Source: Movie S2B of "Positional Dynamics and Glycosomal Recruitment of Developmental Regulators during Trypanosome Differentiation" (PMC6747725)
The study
The authors follow where signalling proteins sit in the cell while Trypanosoma brucei changes from the non-dividing bloodstream "stumpy" form to the procyclic form that lives in the tsetse fly gut. In culture, the change is started by adding cis-aconitate. One of the proteins is TbPIP39, a phosphatase that promotes this change.

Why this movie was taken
It checks in live cells what had been seen by antibody staining of fixed cells. Stumpy-form parasites carrying TbPIP39 fused at its N terminus to mNeonGreen were held in a hydrogel and filmed 2 h after exposure to cis-aconitate. Companion movies show 0 h and 24 h. Left panel: grey transmitted-light view; right panel: the mNeonGreen signal (green), reporting TbPIP39, in the same field. No clock is printed and the frame interval is not given in the text available. The related figure and the 0 h movie give the scale bar as 20 µm; this movie's caption gives no value, so its scale is unsure.

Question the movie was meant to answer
Where in the live cell is the TbPIP39 signal 2 h after cis-aconitate is added?

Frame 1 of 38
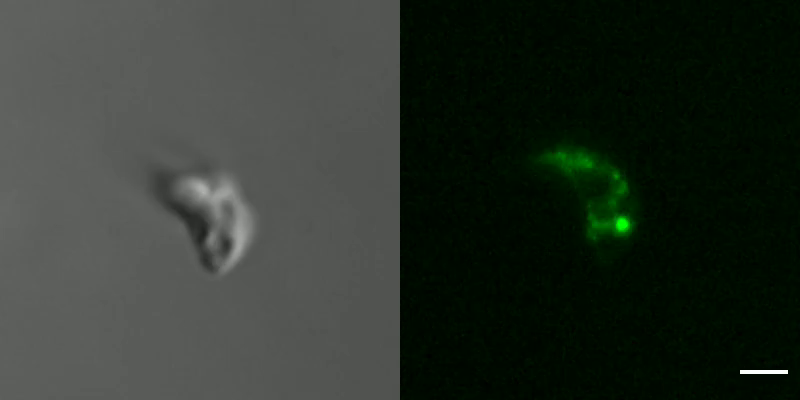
This is a single *Trypanosoma brucei* stumpy form, the arrested bloodstream stage primed for the tsetse gut. Its flagellum emerges from the flagellar pocket, the main site of endocytosis and secretion, near the posterior end, and its glycolytic enzymes are packed into glycosomes, peroxisome-related organelles scattered through the cell. From other work, PAD transporters carry citrate or cis-aconitate inside, which relieves the block that the phosphatase TbPTP1 imposes on TbPIP39; phosphorylated, active TbPIP39 then promotes differentiation. TbPIP39 ends in a glycosomal targeting signal, which an N-terminal mNeonGreen leaves free. The movie asks where this pool sits 2 h after the trigger.

At this moment TbPIP39 is unevenly distributed: one compact focus far outshines the rest, while weaker, grainy signal extends along the curved body and leaves darker gaps. The focus lies within the broader part of the cell, short of its tip. If that tip is the posterior, the position would suit the flagellar pocket region, but the flagellum is not resolved and no pocket marker is present. The grainy pool is probably glycosomal, though individual organelles are not clearly separated. One frame cannot show whether protein is moving between these pools, and the live cell may have shifted between channels.

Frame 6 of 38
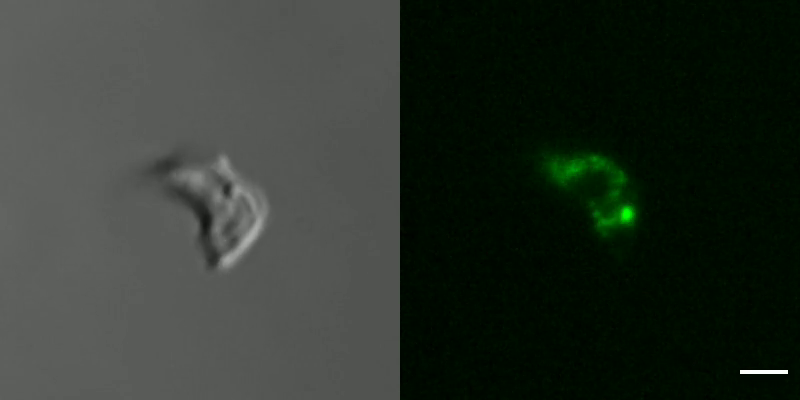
The parasite is alive and flexing in place: its outline bends and re-bends from frame to frame while the cell makes no net progress through the hydrogel. The driver is probably the beating flagellum, which in trypanosomes is attached along the body and deforms it. A ridge sharpens along the convex side and could be that flagellum or the body edge seen in a new tilt.

Through this flexing, the TbPIP39 focus persists as a single compact spot, keeping roughly its place in the broad part of the cell and shifting only slightly as the body bends. A pool held at a fixed structure, such as the flagellar pocket region, would behave this way, but because the frame interval is unknown a tethered or slow-moving vesicle would look the same. The weaker pool also keeps its layout: an arm of grains arches around a dark gap, and a short row of signal branches sideways from the focus, as at the start. That stability suits separate organelles, probably glycosomes, that hold their positions, and no TbPIP39 visibly passes between pools.

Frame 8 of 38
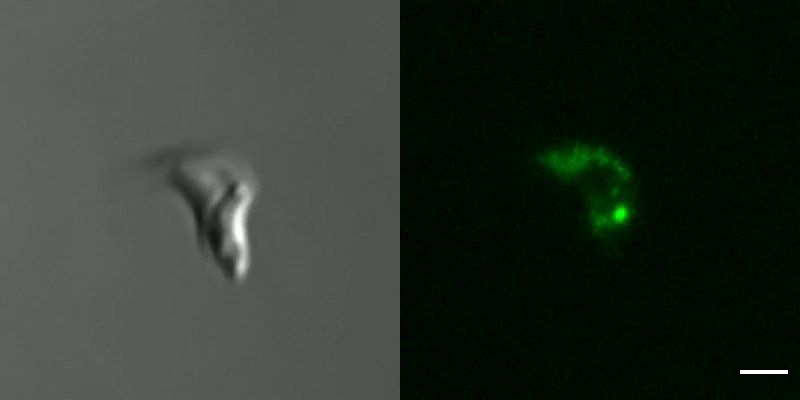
The parasite rolls and flexes its broad half over this interval. The convex flank straightens and thickens step by step into one strong ridge, and the cell looks narrower with a more drawn-out tip. The flagellum, attached along the body, probably drives this twist, but the ridge could equally be a body edge turned on its side.

The TbPIP39 pattern changes far less than the outline. Its focus stays compact and shifts only slightly, remaining inside the broad half and well short of the tip, where faint signal tapers away beyond the focus. This still suits a pool near the flagellar pocket if that tip is posterior, without excluding a tethered or slow-moving vesicle.

The grains linking the focus to the far arm look sparser, probably because organelles tilted out of focus, while the short row beside the focus persists. No transfer of TbPIP39 between pools is evident.

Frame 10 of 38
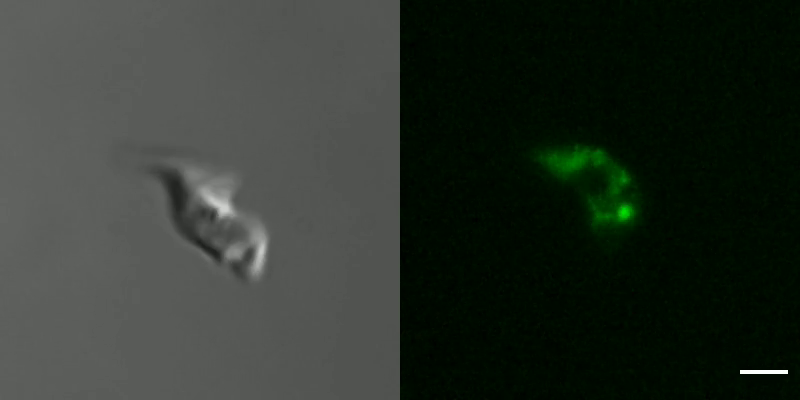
The parasite twists again, now abruptly. Its straight flank ridge holds, only bending slightly, and then breaks into two separate highlights with an indentation between them, while the broad half turns a wider, granular face toward us. Flagellar beating probably drives this roll. The broken ridge weakens the idea that it was simply the flagellum, since a turning body edge or membrane fold explains it more easily, though a flagellum tilting out of focus remains possible.

TbPIP39 reports almost none of this twist: the labelled body keeps its arched shape while the outline is reshaped. The two channels therefore probably show different moments, and the focus's apparent place beside the indented flank cannot be trusted. Within the label itself, the focus stays compact but dims by at least a sixth, most likely because it tilted slightly out of focus. The arm of grains, probably glycosomes, and the short row beside the focus persist around a dark gap, possibly the nucleus or another organelle that excludes them. This steadiness speaks against loss or transfer of TbPIP39.

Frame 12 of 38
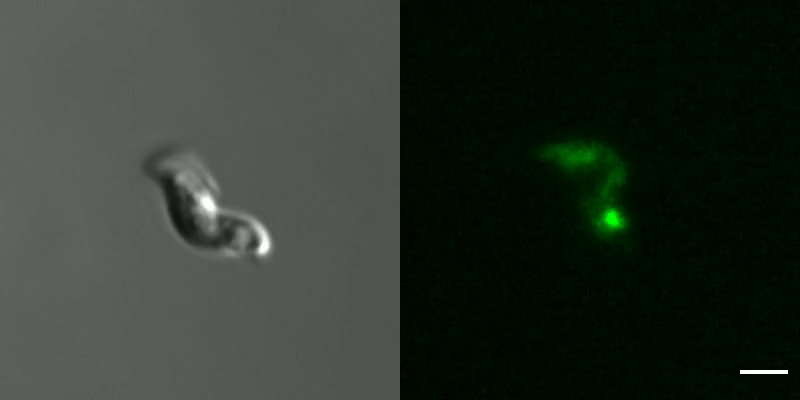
The parasite folds more sharply, its previously indented flank deepening into a hooked bend over two frames while one end curls round and the other blurs out of the focal plane. Flagellar beating probably powers this; a thin line beside the upper body could be the flagellum along its attachment, or simply a membrane fold.

TbPIP39's focus regains brightness and looks larger, which supports my view that its earlier dimming was tilt. Meanwhile the grains thin into a smoother arm, the gap they surrounded closes, and the short row beside the focus is no longer separate. The roll probably stacks nearby organelles over the focus and tips others out of focus; grains fusing into it cannot be excluded.

The TbPIP39 arc now bends the opposite way from the body outline, which strengthens the reading that the channels show different moments, so the focus cannot be placed against this outline. By TbPIP39 signal alone, the focus sits near one end of the labelled body, which still permits a flagellar pocket location without proving it.

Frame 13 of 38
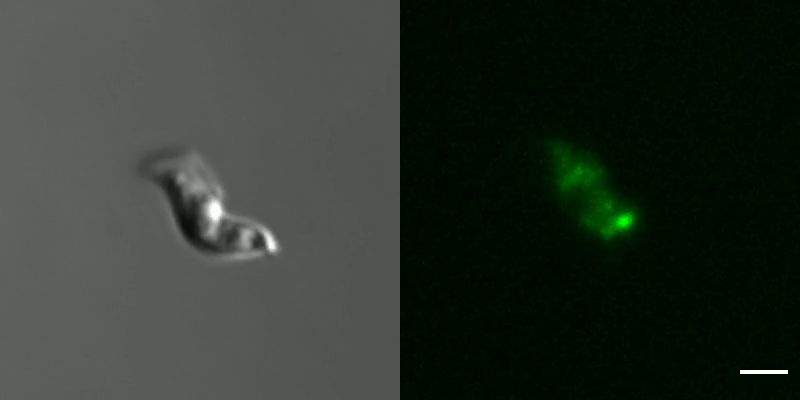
The parasite swings its body again. In transmitted light only its curled end straightens, drawing out into a narrow tip, while the fold in its flank stays. The TbPIP39-labelled body changes far more, going from a thin hooked arc to a broad, nearly straight band within one frame. That mismatch supports the two channels being captured at different moments of a fast flagellum-driven movement.

TbPIP39 keeps its dominant focus at one end of the labelled body. The spot is now smaller and elongated, with a weaker short extension beside it, and patchy signal is spread across the widened body. The extension probably represents neighbouring organelles tilted back out from over the focus, which weakens the fusion alternative I left open, although movement during exposure could also stretch the spot. The patches are consistent with glycosomes seen through the cell's broader face, and their reappearance need not mean TbPIP39 redistributed. A flagellar pocket location remains plausible but unproven.

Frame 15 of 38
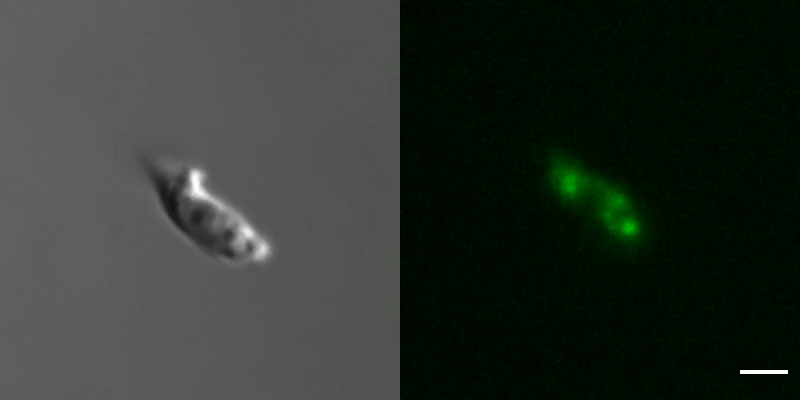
The parasite unfolds: its hooked flank opens over two frames until the body is a nearly straight, plump spindle, with one end still trailing out of focus. A short knob rises on the previously folded flank, probably a membrane fold or a stretch of flagellum turned toward us. Flagellar beating remains the likely driver.

TbPIP39 separates into two groups with a dimmer stretch between them, and it does so in the first step, while the outline is still folded; the label and the outline are not changing together. The familiar focus stays at its end of the labelled body but becomes rounder and loses about a third of its brightness, with a few grains beside it. Patchy signal at the opposite end gathers into a cluster that brightens moderately, to roughly four-fifths of the dimmed focus. The near equality therefore comes from both changes. It probably reflects the focus leaving the focal plane and organelles, perhaps glycosomes, stacking in line elsewhere as the body rolls, rather than TbPIP39 moving across the cell. The dimmer stretch could hold the nucleus, but no DNA marker confirms it.

How far one focus outshines the rest therefore depends partly on orientation.

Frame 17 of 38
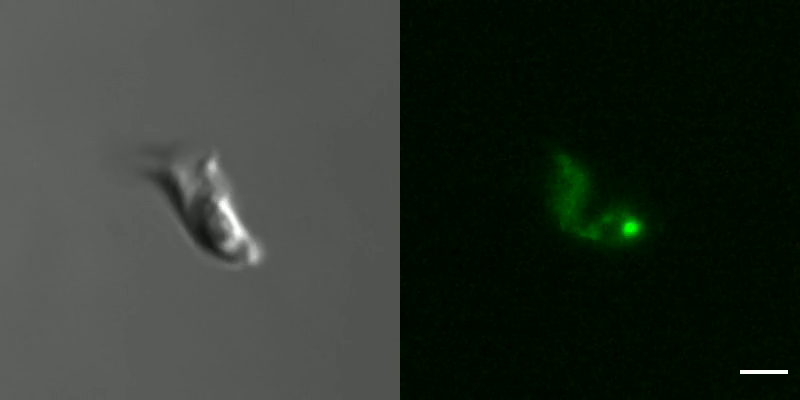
The parasite refolds for one frame, its flank hooking inward, and then opens again into a narrower, nearly straight body. TbPIP39 follows the opposite course: the labelled body stays straight during that refolding and then bends into a sharp elbow as the outline opens. The elbow resembles the hooked outline of several frames earlier, so the label seems to lag behind the transmitted view by a few frames, and the two cannot be compared directly.

Within the label, the second concentration does not last. The far cluster stretches into a longer patch, nearly as bright as before, then spreads into a dim, fairly even arm. This supports organelle stacking during a roll. The original focus stays at its end of the labelled body and is now compact and clearly dominant, with fine grains curving from it around a small dark gap. It probably came back into focus; recruitment of TbPIP39 from the far arm is possible but not needed.

In transmitted light, a thin flap spreads from the folded flank and then narrows, while blurred wisps trail from the end opposite the focus. If these include the free flagellar tip, that end is anterior and the focus lies toward the posterior, as a flagellar pocket location would require. Motion blur of the body could look similar.

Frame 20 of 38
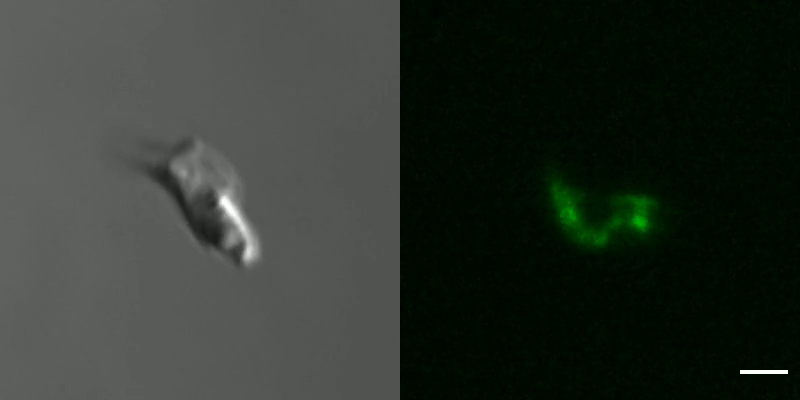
The parasite rolls its focus-bearing end, and the neighbourhood of the TbPIP39 focus turns into view. A faint spur appears beside the focus, lengthens over three frames and finally spreads into a short crossbar, while the small gap beside it opens out. The spur is probably the same short, branched row of organelles, perhaps glycosomes, that lay beside the focus in the opening frames, now seen from another angle: it has a similar length, brightness and crossbar end. It joins the elbow of the labelled arm and does not point toward the cell tip in transmitted light, so it does not show a labelled posterior tip beyond the focus. If it is the same row, it supports grains held close to the focus, as some structure near the flagellar pocket might do, though the pocket is unmarked.

The focus stays compact at first, then becomes dimmer and blockier in the last frame, while a patch in the far arm brightens. Tilt or movement during exposure explains this better than TbPIP39 dispersing, though one frame cannot decide.

In transmitted light, the body narrows and then a thin rounded flap swells from its flank. The wisps persist at the opposite end, which suits a beating flagellar tip but also a body end held out of focus.

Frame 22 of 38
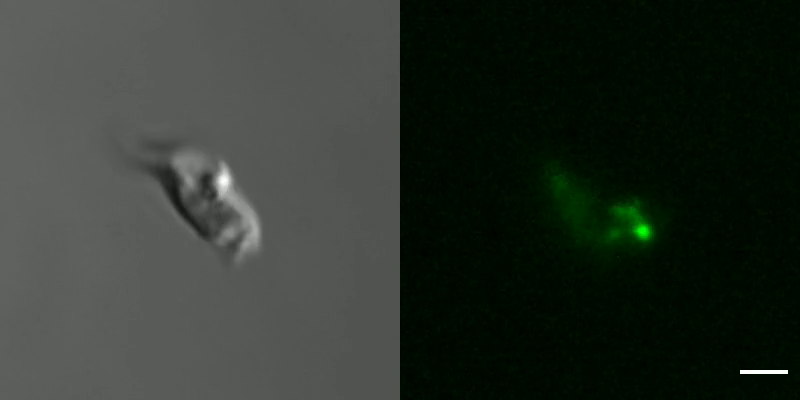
The parasite rolls again, and TbPIP39's focus recovers at once: it is compact in the next frame and brightest in the current one. That quick return supports tilt or motion, not dispersal, behind its blocky look. The far arm first widens into a patchy band, then fades to a diffuse haze. Because the focus had already sharpened while that band was still bright, the haze is better explained by the arm leaving the focal plane than by TbPIP39 draining into the focus.

The branched row beside the focus stays attached to it and swings back toward the far arm, leaving the focus at the outer edge of the brighter labelled body. Its grains, probably glycosomes, thus keep their association with the focus while the arm's signal comes and goes. A flagellar pocket location remains possible, but this interval does not strengthen it.

In transmitted light, the flank flap extends along the body, then disappears as a knob rises, probably a membrane fold or flagellum turned by the beat.

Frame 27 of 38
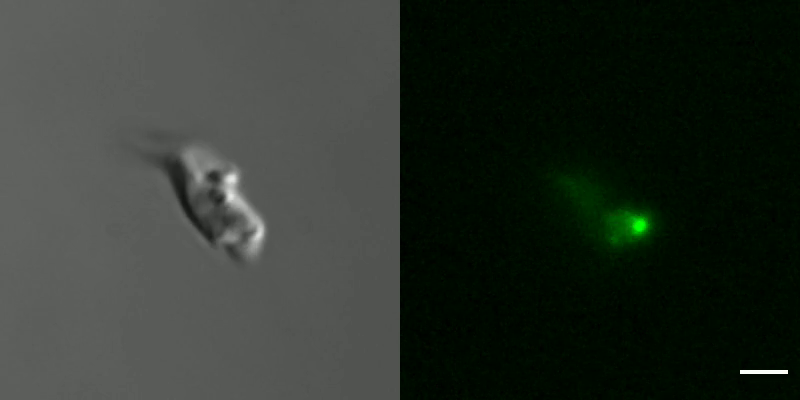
The parasite now holds its body fairly steady while the wisps opposite the focus keep changing between single and forked shapes. Such fast movement beside a quiet body points to a beating flagellar tip more than to whole-body blur, so that end is probably anterior and the TbPIP39 focus lies toward the posterior. With the body quieter, matching the channels is a little safer: the focus falls inside the focus-bearing end, just short of its tip, as a flagellar pocket location would predict, though without a marker for it.

TbPIP39's nearby grains, probably glycosomes, stay bunched around the focus throughout, so this grouping is more lasting than the far cluster was. The far arm brightens, then fades again, which supports tilt through the focal plane. The focus briefly blends into the bunch before ending larger and brighter; refocusing or overlapping organelles probably explain this, but local accumulation cannot be excluded.

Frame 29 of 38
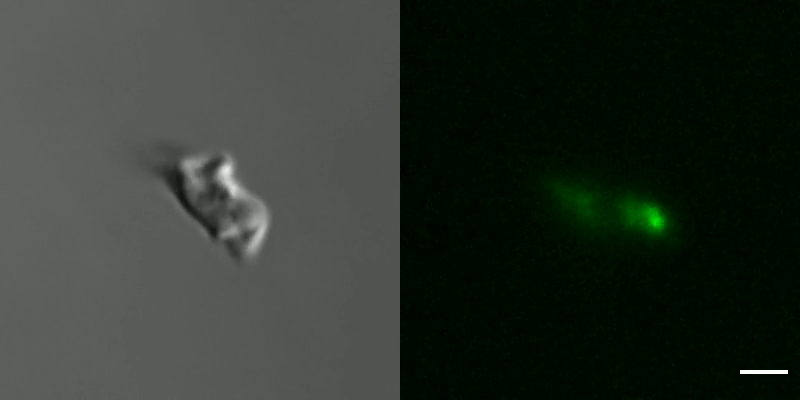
The parasite's quiet spell ends with another roll of the body. First the flank knob rises while the body stays narrow; then the focus-bearing half bulges sideways and the cell looks shorter and broader. The wisps at the opposite end merge into one blur, which still suits a beating flagellar tip.

TbPIP39's focus stays round and bright through the first step, then becomes dimmer and irregular as its neighbouring grains smear into a smooth patch. The far arm brightens in that same frame, with a dimmer stretch between. This seesaw fits the body tilting one end out of focus and the other in, with some blur, better than TbPIP39 crossing the cell. It also weakens the local accumulation I left open, since the focus's extra brightness was short-lived. The dimmer stretch could hold the nucleus, but is unmarked.

Because the labelled body now lies at a different angle from the outline, matching the channels is unsafe again. A faint haze beyond the focus permits, but does not prove, a subterminal position near the flagellar pocket.

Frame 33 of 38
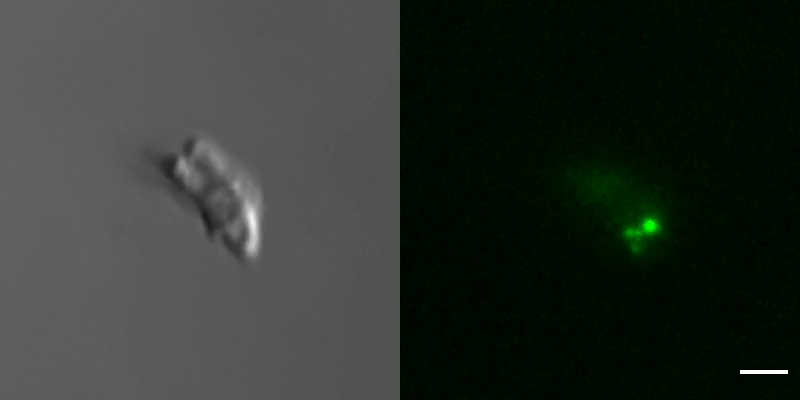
The parasite's focus-bearing end swings back into focus, and the TbPIP39 there resolves into one dominant spot with separate smaller grains. In the first step that end is still a dim smear; it then splits into a spot and neighbours, and by the last two frames the spot is round and bright beside two or three grains around a small dark gap. Because the grains keep almost the same arrangement across those two frames, they are probably neighbouring organelles, perhaps glycosomes, held close to the focus by some local structure. The irregular focus I described last time was therefore mostly blur.

The far arm fades to haze as this group sharpens, which again suits tilt, although transfer is not strictly excluded.

The body's knobbed flank meanwhile smooths into a bowed ridge, probably through flagellum-driven rolling. If the channels match here, the focus lies short of the tip with a grain nearer to it, consistent with clustering near the flagellar pocket, which remains unmarked.

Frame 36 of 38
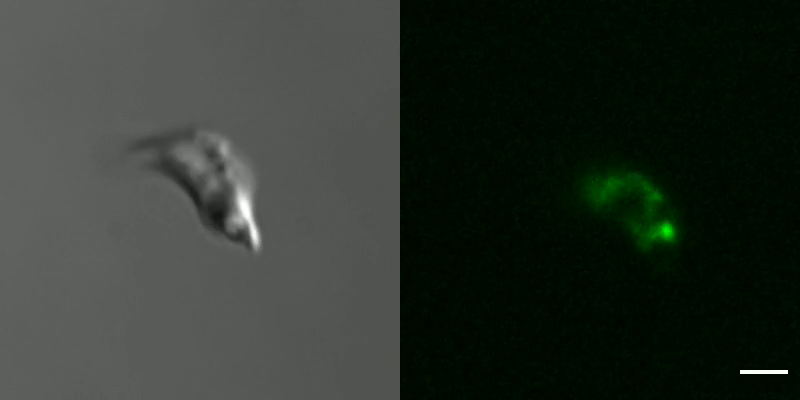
The parasite rolls its far half into the focal plane, and TbPIP39 there changes from haze into a patchy band curving back to the focus. In the first step a sinuous ridge appears along the body and the focus-bearing tip looks blunt, yet the focus and its neighbouring grains barely change. That supports grains held together locally, although channels captured at different moments could also explain it. The far band then emerges over two frames, first as a few grains nearest the focus.

The focus becomes somewhat smaller and its neighbours blur, but it stays the brightest point at its end of the labelled body. Refocusing explains this better than TbPIP39 leaving the focus. With both regions visible together, the signal combines a dominant spot with a body-wide, probably glycosomal pool. The band encloses a dark gap that could be the nucleus, unmarked here.

The wisps opposite the focus lengthen, fork and merge, again suggesting a beating flagellar tip. Faint haze beyond the focus still permits a subterminal, pocket-region position without proving it.

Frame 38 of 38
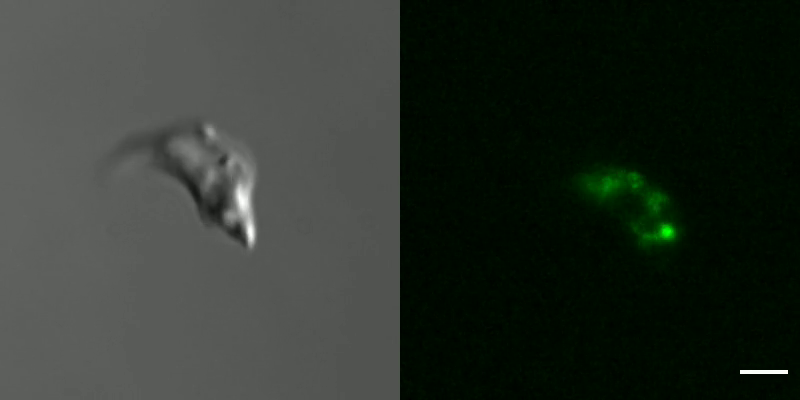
The parasite keeps flexing, and its far TbPIP39 band breaks into separate clusters: a hazy patch at the far end and two grainier groups leading back toward the focus. Such graininess suits TbPIP39 held in many separate organelles, probably glycosomes, coming into sharper focus, rather than a smooth cytosolic pool; without a glycosome marker, their identity stays inferred.

The focus remains round and dominant in both steps while its neighbours thin into a short curved row, so the far pool sharpens without visibly drawing on it. The label has returned almost to its opening layout: one spot, a short row branching from it, a dark gap and an arched grainy arm. That return argues that the changes in between were mostly orientation and focus, with no lasting redistribution. Opposite the focus, the wisps form a bent strand and then a broader blur, again suggesting a beating flagellar tip. The focus now falls just outside the body outline, an impossible position that shows the channels do not match here. Faint signal tapering beyond the focus is the safer sign that it lies short of the tip.

For this cell at 2 h, TbPIP39 therefore shows a lasting spot toward the probable posterior plus a body-wide granular pool. A flagellar pocket location is plausible but unproven, and whether this mixture is a stage in relocation requires the 0 h and 24 h movies.

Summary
After cis-aconitate exposure, from other work, uptake through PAD transporters reduces TbPTP1's hold on TbPIP39, which becomes phosphorylated and promotes differentiation, apparently through trafficking to the glycosome [PMC3798605]. This movie follows one living parasite around 2 h after the trigger. Times are given as frames because the interval is unknown, and no sizes are given: a 20 µm bar would make this cell more than 40 µm long, implausible for a stumpy form.

The cell bends and rolls throughout, probably driven by its flagellum, shifting by less than one scale bar overall. In transmitted light it folds at 11–14, opens at 15, refolds at 16, stays steadier over 22–27 and broadens at 29. The TbPIP39 label bends in a similar sequence but seems to lag by about three to seven frames (folded outline 11–16, elbowed label 17–22), so matching label to outline frame by frame is unsafe. TbPIP39 shows a compact focus toward one end plus a weaker pool along the body. The focus dims or blurs at 10, 14–16, 20 and 29–31 and recovers each time. The wider pool alternates between grains (1, 38) and haze or a smooth arm (12, 22–34). A second concentration at 14–16 is lost by 17. By 38 the label has nearly returned to its opening layout, so tilt and motion explain these changes better than protein transfer. Overall signal falls by about a sixth, which bleaching or focus could cause.

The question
The movie answers partly. In this cell, TbPIP39 is in both a bright focus near one end and a granular pool through much of the body. Frames 1 and 38 show both best; frames 12 and 29 show how orientation and blur hide the grains. Faint signal tapering beyond the focus (1–10, 36–38) places it short of the tip, and wisps opposite it (22–27, 36–38) suggest that its end is posterior. A flagellar pocket association is therefore plausible, though unmarked here. The companion movies support it: in a fixed cell at 30 min, antibody staining puts a dense TbPIP39 mass between nucleus and kinetoplast, around the pocket, with more anterior label overlapping a glycosomal marker. At 0 h, two live cells already have a spot near one end plus a comparably bright patch toward the other, so the mixture at 2 h is not in itself a sign of relocation. At 24 h, the cell shown has many separate puncta and no dominant spot. Relocation by 24 h fits, but with one or two cells per time, how much had occurred by 2 h cannot be judged.

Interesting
1. The focus outlasts repeated bending and stays much brighter than most grains (1, 17, 38). It could be a pocket-associated membrane site, an organelle cluster, or a lysosome receiving glycosomes, since a glycosomal enzyme increasingly overlaps the lysosomal marker p67 during this differentiation [PMC4474607]. A tag aggregate is less likely, given the similar site in antibody staining. Its persistence is fairly certain, its identity is not. Imaging with pocket, pocket-associated ER, glycosome and p67 markers would separate these.

2. A short, branched row of grains stays attached to the focus, often bordering a small dark gap, and is seen from several angles (1–10, 18–22, 32–34, 37–38). It may be glycosomes held around the pocket, kinetoplast or another excluding structure. I am fairly sure that the grouping is real because it returns after each roll, but not that it is the same organelles. Fast three-dimensional imaging with DNA, glycosome and pocket markers would test this.

3. No lasting exchange between focus and grains is visible, so the focus might be a slowly exchanging store. Confidence is low, because the movie's duration is unknown and steady two-way exchange would be invisible. Bleaching either pool in immobilised cells, or photoconverting a suitable TbPIP39 fusion, would measure exchange.

